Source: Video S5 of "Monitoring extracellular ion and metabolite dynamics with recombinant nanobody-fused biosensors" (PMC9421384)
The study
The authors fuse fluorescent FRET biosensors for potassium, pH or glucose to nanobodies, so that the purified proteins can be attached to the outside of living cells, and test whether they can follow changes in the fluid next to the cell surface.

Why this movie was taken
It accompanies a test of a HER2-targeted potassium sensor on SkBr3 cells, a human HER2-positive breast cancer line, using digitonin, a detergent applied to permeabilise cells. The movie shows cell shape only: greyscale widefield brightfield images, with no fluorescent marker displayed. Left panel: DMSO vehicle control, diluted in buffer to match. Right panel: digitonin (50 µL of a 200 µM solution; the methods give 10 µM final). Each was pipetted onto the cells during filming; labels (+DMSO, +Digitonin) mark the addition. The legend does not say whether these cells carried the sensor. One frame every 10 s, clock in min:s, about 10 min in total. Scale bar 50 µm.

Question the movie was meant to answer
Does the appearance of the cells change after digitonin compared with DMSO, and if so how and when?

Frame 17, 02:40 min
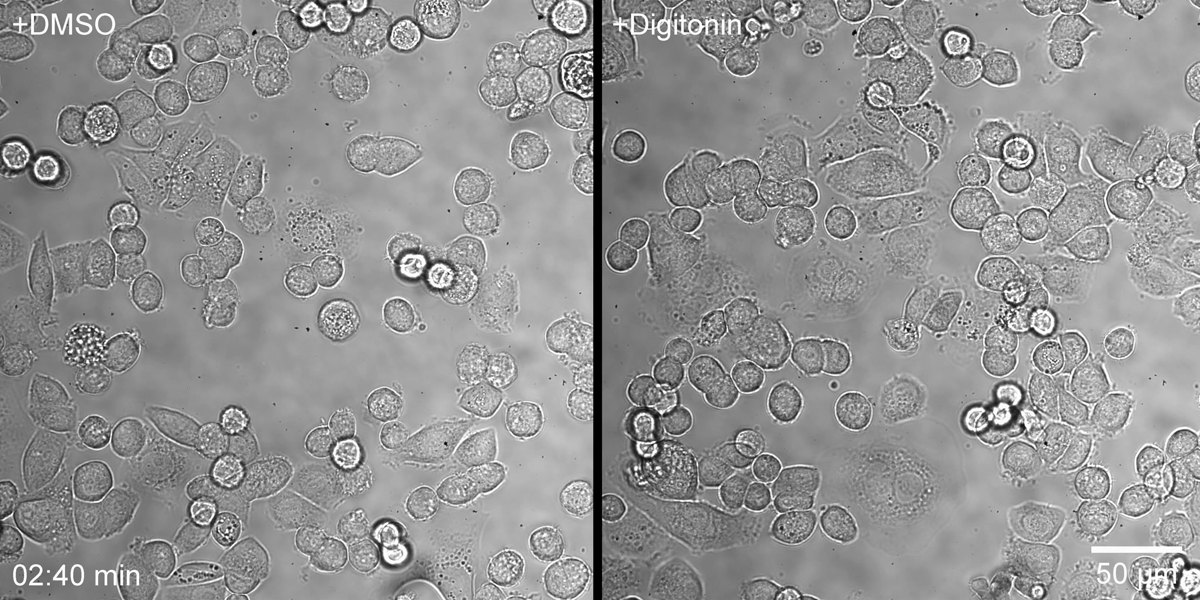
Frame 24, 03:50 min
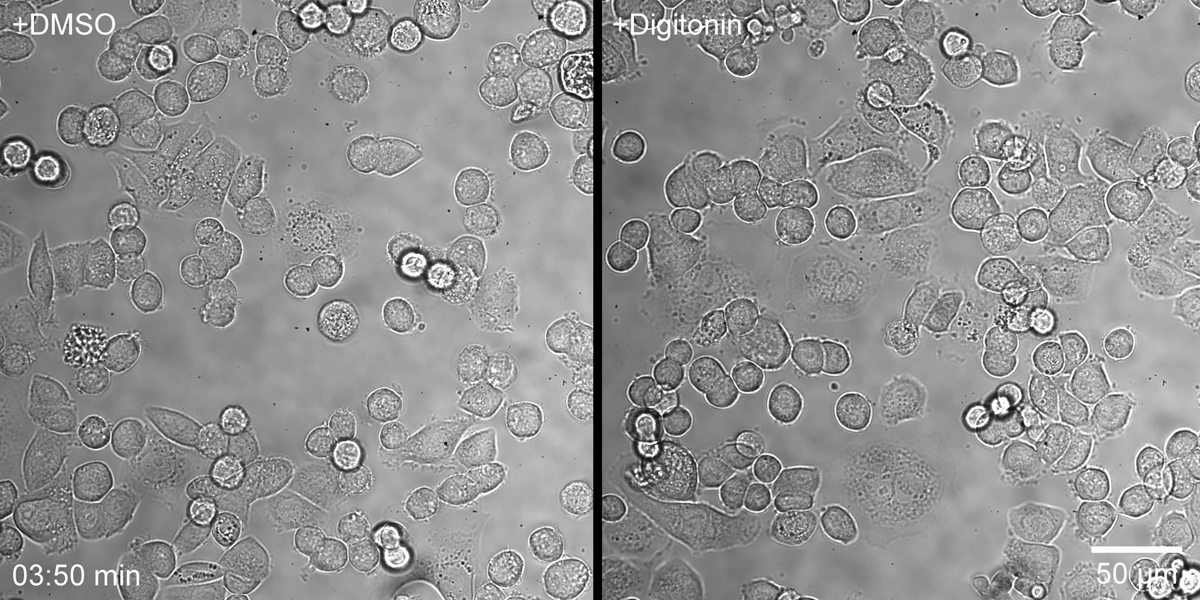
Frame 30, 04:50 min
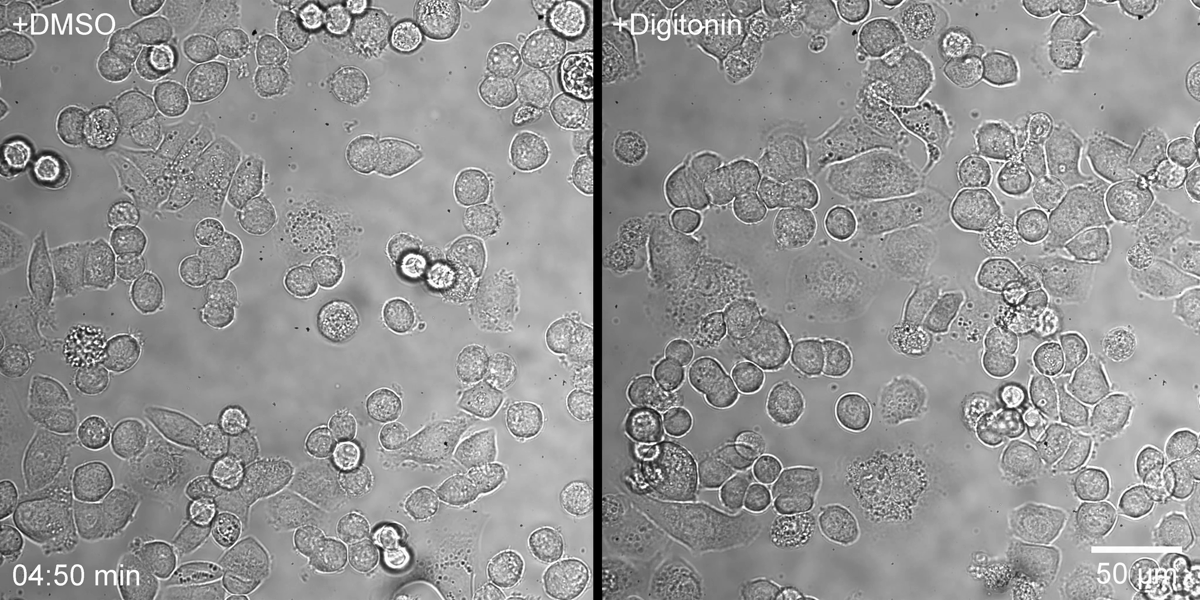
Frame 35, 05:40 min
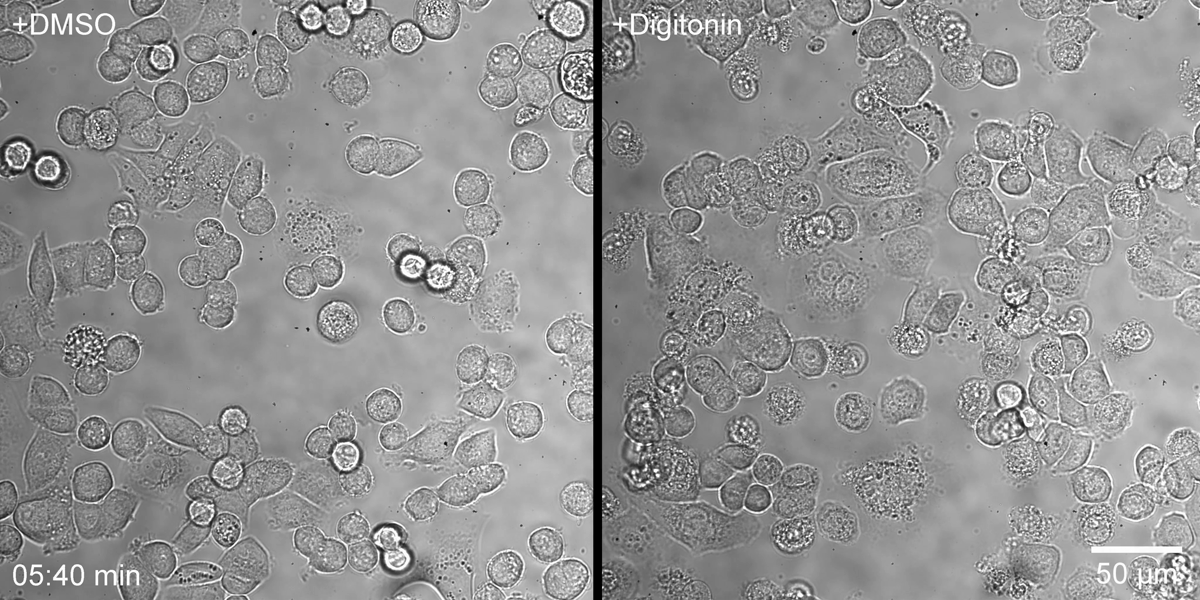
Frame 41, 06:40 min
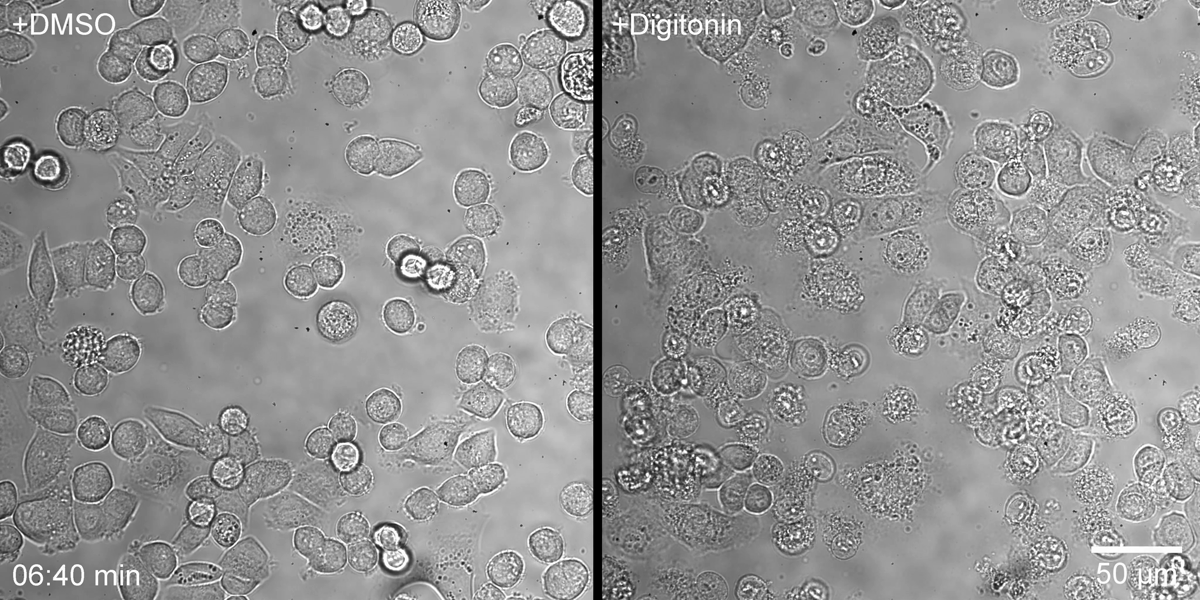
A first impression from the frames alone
Opened loose or rounded cells split into a round body and a trailing string of granules, instead of lysing in place. Seen: the first sphere collapses at frame 24. By frames 25-28 a smooth round body sits roughly 15-20 µm away, still joined to the old site by a granule trail. A sphere in the lower clump fails near frame 30 and by frame 34 also has a granular string ending in a smooth lobe. The isolated round cell opens near frame 30, elongates by frame 32, and by frame 39 is a streak with granules at one end and a smooth round body at the other. Inference: the body is probably the nucleus, and the trail is organelles held on residual cytoskeleton or membrane tether. Spread cells mostly leave granules around their nucleus, so adhesion may decide whether the nucleus leaves. The travel is larger than passive settling within a cell footprint would give. It could come from a pressure jet through a local rupture, contraction of the remnant, or drag by flow.

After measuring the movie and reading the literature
Detergent-opened cancer cells push out their nuclei
After digitonin opened these breast cancer cells, a smooth round body, very probably the nucleus, came out of one side of many of them (clearly in 6 of 12 isolated cells that could be judged), while the grainy cell contents stayed where the cell had been attached.

Digitonin makes holes in the cell's surface membrane. The authors used it to release potassium from SkBr3 breast cancer cells and describe swelling, rupture and death. The first reader noticed some opened cells splitting into a smooth round body and a trail of granules.

What cannot be tested comes first. The film has no DNA dye, inhibitor, calcium-free condition or z-stack, so the identity of the body and the force that moves it are inference.

The observation holds for all three named cells. The first is intact at frame 23 and collapsed at 24; by frames 28-30 a body about 13 µm wide lies 19 µm away, tied back by granules. The second travels 20 µm. The third is isolated: it turns granular at frames 29-31, a lobe emerges at 32-33 and the remnant becomes a streak.

It is wider than three cells but not universal. Of 15 comparatively isolated cells, 12 could be scored: 6 separated clearly, 3 partly, and 3 kept the nucleus among its granules. At least one rounded cell in a clump became a granular ball with no trail. None emerged in the part of the DMSO panel inspected, about a quarter, where cells were not counted.

The body is very probably the nucleus, from its shape, size and nucleolus-like inclusions. In 26 selected cells the exits show no shared direction (R 0.05, p about 0.94), which argues against flow as the main cause, though I did not map flow. Granules left at the original site argue against toppling alone, but vertical motion was not measured.

An internal push is therefore favoured, with no mechanism shown. One flat cell draws inward, but the measured shrinkage depends on threshold and reverses, that cell kept its nuclei, and an expelling cell grew in area. The adhesion idea is a tendency: 5 of 7 rounded and 1 of 5 spread isolated cells separated clearly, while other attached polygonal cells also expel.

The paper's text does not mention this; Figure S7D shows the end state uncommented. The two other movies opened lack digitonin. The nearest paper opened, PMC10042736, reports PADI4-dependent nuclear expulsion from tumour cells after ionophore; in PMC10120145 Triton leaves nuclei in place. What remains new is the fast, one-sided exit of a compact body after digitonin: a modest new case of a known kind.

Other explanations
1. Drag by bulk flow or pipetting (about 5% as main cause). Against: no shared heading in 26 cells; first event at frame 24, 2 min 20 s after the label. For: a floating object crosses at frame 32, so local flow exists and could move bodies once free. No particle-tracked flow field was measured.
2. A large bleb or vesicle, not a nucleus (about 8%). Against: nucleolus-like inclusions. Only a DNA dye could exclude it. A separate overlying cell: excluded for isolated cells but not for every case in clumps; 1065,52 touches a neighbour.
3. Toppling or settling alone (about 5%). Against: granules stay while the body lies about 16-20 µm away in the three cases. For: bodies change focus, so part of the motion is vertical and was not measured.
4. Drift, focus or splice artefact (about 1%). Against: specks stay in place in the crops. Phase correlation gave one 5.2 px outlier in the digitonin panel, not matched by the specks, and about 1 px slow drift in DMSO; both are below the 29-36 px travel of the three cases.
5. PADI4-type chromatin expulsion (about 5%). Against: bodies stay compact for minutes and leave within tens of seconds of opening; the published cases are chromatin expansion, shown after 30 min of ionophore or hours of Raptinal. Untested here.

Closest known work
Nearest, opened: PMC10042736. Dying tumour cells, including breast cancer 4T1, expel nuclei after calcium ionophore A23187 or Raptinal, filmed with H2B-GFP. Same: nuclear material leaving injured tumour cells, calcium-linked. Different: PADI4-dependent, citrullinated, decondensed chromatin; here an unlabelled compact body leaves cells just opened by digitonin.
Opened: PMC10120145. Triton X-100 strips adherent cells and leaves nuclei in place; digitonin did not fully clear cytoplasm (their Fig. S1, not seen). Same: detergent separates cytoplasm from nucleus. Different: no one-sided exit in the passages read.
Not opened (title and abstract only): PMC12317086, proteomics of expelled tumour nuclei; PMC6150531, recovery after digitonin.
Ten searches found no exact match; they cover titles and abstracts of open papers only, so older work could be missed.
Left as new: the fast, one-sided exit of a compact body with granules left behind, in digitonin-treated SkBr3 cells.

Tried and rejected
A low-threshold texture mask merged neighbours and background and was discarded; the stricter version is still imperfect for case 3. Shrinkage of the giant flat cell depended on threshold and reversed by frame 50. I first took the left sphere of the lower clump (975,420) as case 2; it became a granular ball with no clear string, a rounded cell that counts against a universal rule; the matching cell is 1043,321. A round-versus-spread travel comparison in the selected 26 overlapped. A whole-panel DMSO count and a flow field were not made.

